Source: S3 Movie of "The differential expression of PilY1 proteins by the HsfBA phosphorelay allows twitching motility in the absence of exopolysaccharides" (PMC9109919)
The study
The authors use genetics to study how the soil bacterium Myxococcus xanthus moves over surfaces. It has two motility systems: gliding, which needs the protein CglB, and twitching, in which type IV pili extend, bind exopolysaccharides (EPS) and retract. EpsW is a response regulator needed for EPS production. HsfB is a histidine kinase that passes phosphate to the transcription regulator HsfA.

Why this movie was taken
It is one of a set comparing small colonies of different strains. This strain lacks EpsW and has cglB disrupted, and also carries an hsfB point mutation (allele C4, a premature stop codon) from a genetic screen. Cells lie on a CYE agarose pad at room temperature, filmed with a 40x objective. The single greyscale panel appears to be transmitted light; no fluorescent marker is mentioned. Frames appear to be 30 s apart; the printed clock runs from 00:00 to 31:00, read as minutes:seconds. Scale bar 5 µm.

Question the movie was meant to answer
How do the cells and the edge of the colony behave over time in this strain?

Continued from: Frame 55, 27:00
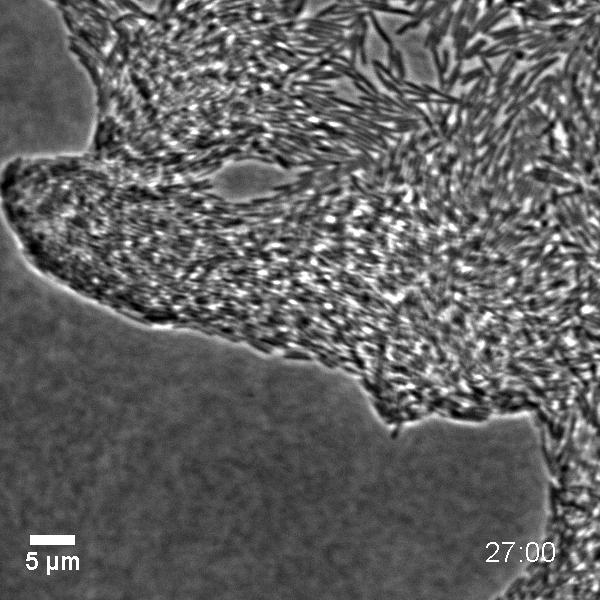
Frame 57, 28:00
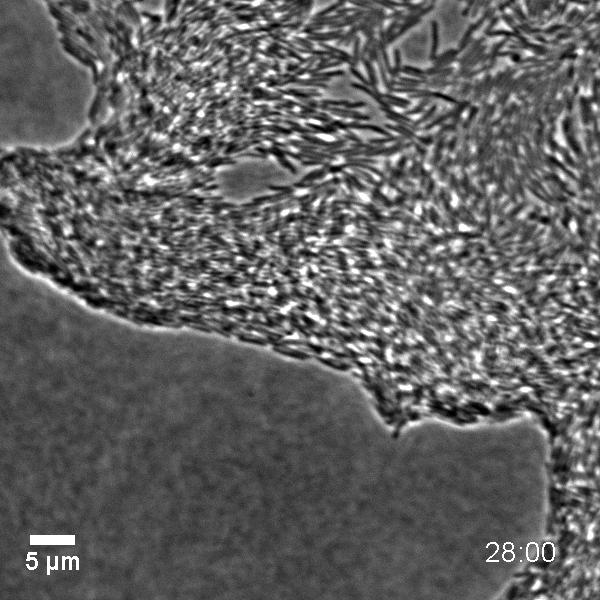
The new lobe keeps streaming forward, and its tip now runs out of view. Its leading shoulder still shifts outward, by roughly 1-1.5 µm in one minute, while the flank farther back barely moves, so cells still travel along the lobe without spreading sideways. Where the lobes join, cells round off the sharp inner corner by 1-2 µm. The older lobe's free margin gains about 1 µm, and the agar pocket stops shrinking.

Behind the older lobe, the parallel stream loosens: its rods separate and bare agar spreads among them, so the renewed supply I proposed at 27:00 was brief at best. Beside it, loosely spaced rods give way to a tightly packed, curved array that fills gaps. Cells deeper in the colony are therefore still rearranging and probably refilling part of the depleted sheet, but unevenly.

The lower packet and its rod stay attached, and no cell breaks away. Cohesive twitching remains likely, though pressure or flow could contribute.

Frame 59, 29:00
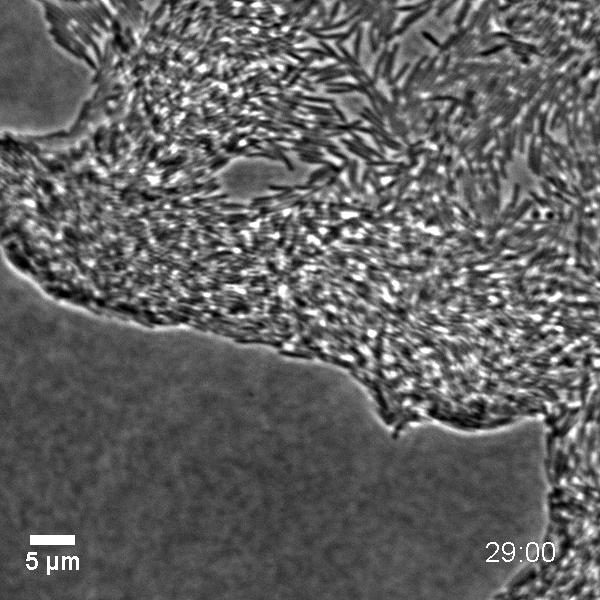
The colony keeps sending cells outward through both lobes, at a growing cost to the sheet behind. The new lobe's lower shoulder moves about 2 µm along the lobe in one minute, close to the tip's earlier pace, and cells along its other face fill the corner between the lobes by another 1.5-2 µm. A smooth, low-contrast strip now lines this corner, probably a thin cell layer spreading over the agar. The older lobe gains only about 1 µm, though rods at its rim form a parallel packet.

The agar pocket reopens slightly at its inner end, by about 1 µm, as rods there separate, so the lobes' junction does not simply heal it. Deeper in, rods partly fill one bare patch while a new gap opens inside the packed array I noted at 28:00. That refilling was therefore redistribution and did not restore the sheet.

Beside the pinned lower packet, the margin bulges by less than 1 µm. No cell escapes, as expected for cohesive twitching, though fluid flow could also help the thin layer spread.

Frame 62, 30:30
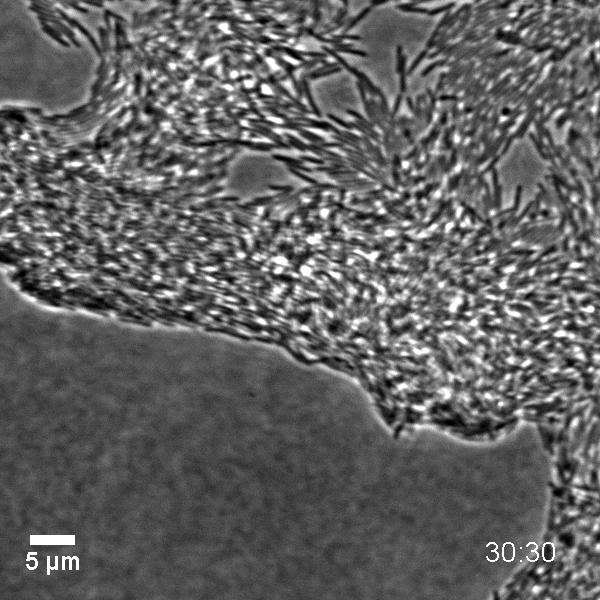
The colony keeps feeding both lobes from a sheet that is now visibly opening up. The new lobe's shoulder shifts outward by about 2 µm in 1.5 minutes, somewhat slower than before, while rods inside it run lengthwise. Along its other face, cells fill the corner between the lobes by about 3 µm. The smooth strip there now shows fine parallel rods curving with the margin, so it does contain cells and is not just spreading fluid. On the older lobe, the rim packet slides outward along its rods: its outer edge gains about 2 µm and its inner ends pull away from the corner by 3-4 µm, opening bare agar behind it, though a file of rods still links it to the sheet.

Behind the lobes, existing gaps enlarge, two of them to several micrometres across, as depletion predicts. At 30:00 a pair of rods lies almost free in one gap, about 1 µm from its neighbours, and is no longer separate by 30:30. Nearby, rods tighten into a slanted, fan-like stream toward the older lobe and the junction, and some close the pocket's inner end by about 2 µm. Neighbour contacts, probably through pili and adhesion, could organise such streams.

Beside the pinned packet, the margin bulges about 1 µm further. No cell breaks away from the outer margin; internal pressure could contribute.

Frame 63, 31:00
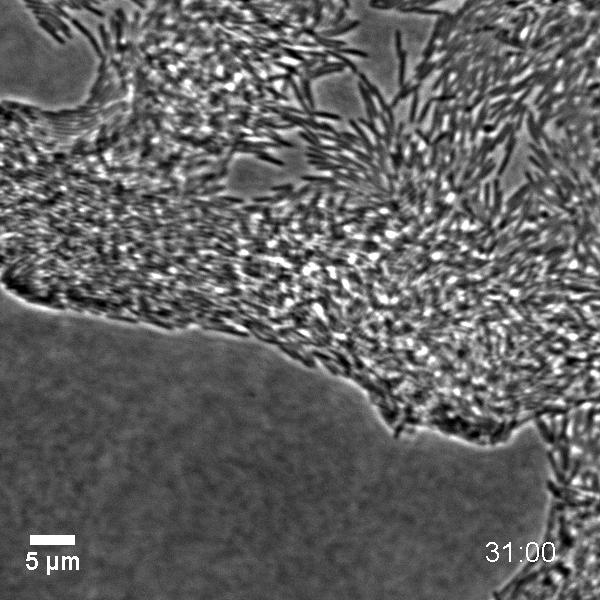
The colony ends the movie still moving as one cohesive group, with the supply sheet loosening further. In the last 30 seconds the new lobe's shoulder shifts outward by roughly 1 µm, while the corner between the lobes gains under 1 µm. Behind them, the fan-like stream that tightened by 30:30 splays: its packed rods separate and become individually outlined, and the agar pocket's inner end reopens by about 2 µm. Rods also enter the gap farther back and narrow it, so cells there are being redistributed, and gaps do not simply enlarge.

The lower packet and its protruding rod remain pinned, and no cell leaves the outer margin. Over 31 minutes, this strain thus shows sustained, uneven group migration without sustained single-cell gliding. That fits pilus-driven twitching. The epsW parent strain, filmed alike, shifts its margin by no more than about 2 µm in the same time, so growth and passive spreading of a colony do not explain this advance. Whether EPS has returned is not visible: in other work, deleting epsW abolishes detectable EPS and S motility (PMC4671073), yet pili can move EPS-less cells in methylcellulose medium (PMC4731782), so the pili here could also be gripping something else.

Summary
*Myxococcus xanthus* gliding needs CglB, which is disrupted here, so active migration should depend on type IV pili attaching to neighbours or the surface and retracting. EPS is their usual anchor, and in other work deleting epsW abolishes detectable EPS and S motility (PMC4671073); this strain also carries the hsfB C4 stop. Pili and EPS are not visible.

The colony still advanced as a cohesive sheet. Two rafts moved outward from 00:00 and merged by 08:30, continuing at roughly 1-2 µm/min. After about 15:30 the middle of the front grew into a finger-like lobe, which moved about 3 µm/min around 18:30-22:00 and then slowed to about 2. This front travelled nearly 50 µm between 00:00 and 26:00, too fast for growth alone. The older lobe advanced more slowly, and the two joined by 25:00 around a pocket of bare agar. A packet on the lower margin became a tongue that bridged to the separate mass by 23:30. Behind the lobes, small gaps were present from about 10:30, and the dense sheet thinned into streams and open gaps from about 18:30, probably because outflow exceeded resupply.

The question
The cells move together and the edge expands unevenly: some stretches become fast lobes while others stay nearly still. Rods rearrange within the mass, and I saw none leave the outer margin. The frames at 00:00, 12:30, 19:30 and 26:00 show the advance; 26:00 and 31:00 show the depleted sheet behind it.

The companion movies give the contrast. The parent without the hsfB mutation (S1 Movie) shifts its margin by about 2 µm at most in 31 minutes, and its cells change places far less. A pilA gliding mutant (S2 Movie) stays put over its 5 minutes. Growth and passive spreading therefore do not account for the advance, and pilus-driven twitching linked to the hsfB allele is the best reading. This is one field per strain. It does not show that EPS returned: pili can move EPS-less cells in methylcellulose medium (PMC4731782), so they may have another anchor here. An EPS assay, and pilA deletion in this strain, would settle both points.

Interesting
1. One stretch of edge becomes a finger and speeds up (15:30-22:00). Local alignment, supply or reduced adhesion could start it, but order inside was patchy while speed held or rose. I am confident of the finger, unsure of the cause. Tracking sparsely labelled cells, with and without pilA, would test it.

2. A packet at the front's lower corner, with one rod protruding from about 18:30, stays pinned to 31:00 while lobes advance nearby. Local surface polymer, strong adhesion or an inactive cell could hold it. The pinning is clear, its cause a guess. EPS staining and fluorescent pilus labelling could tell, followed by gently dislodging the rod.

3. A thin layer of fine, parallel rods curves along the corner where the lobes join (30:30-31:00), while a packet on the older lobe's rim slides away beside it. The layer could be a cell monolayer spreading in a thin fluid film, with cells aligned by contact or by the edge. I am moderately sure it contains cells. Fluorescent cells, z-stacks and tracer beads would separate cell movement from flow.

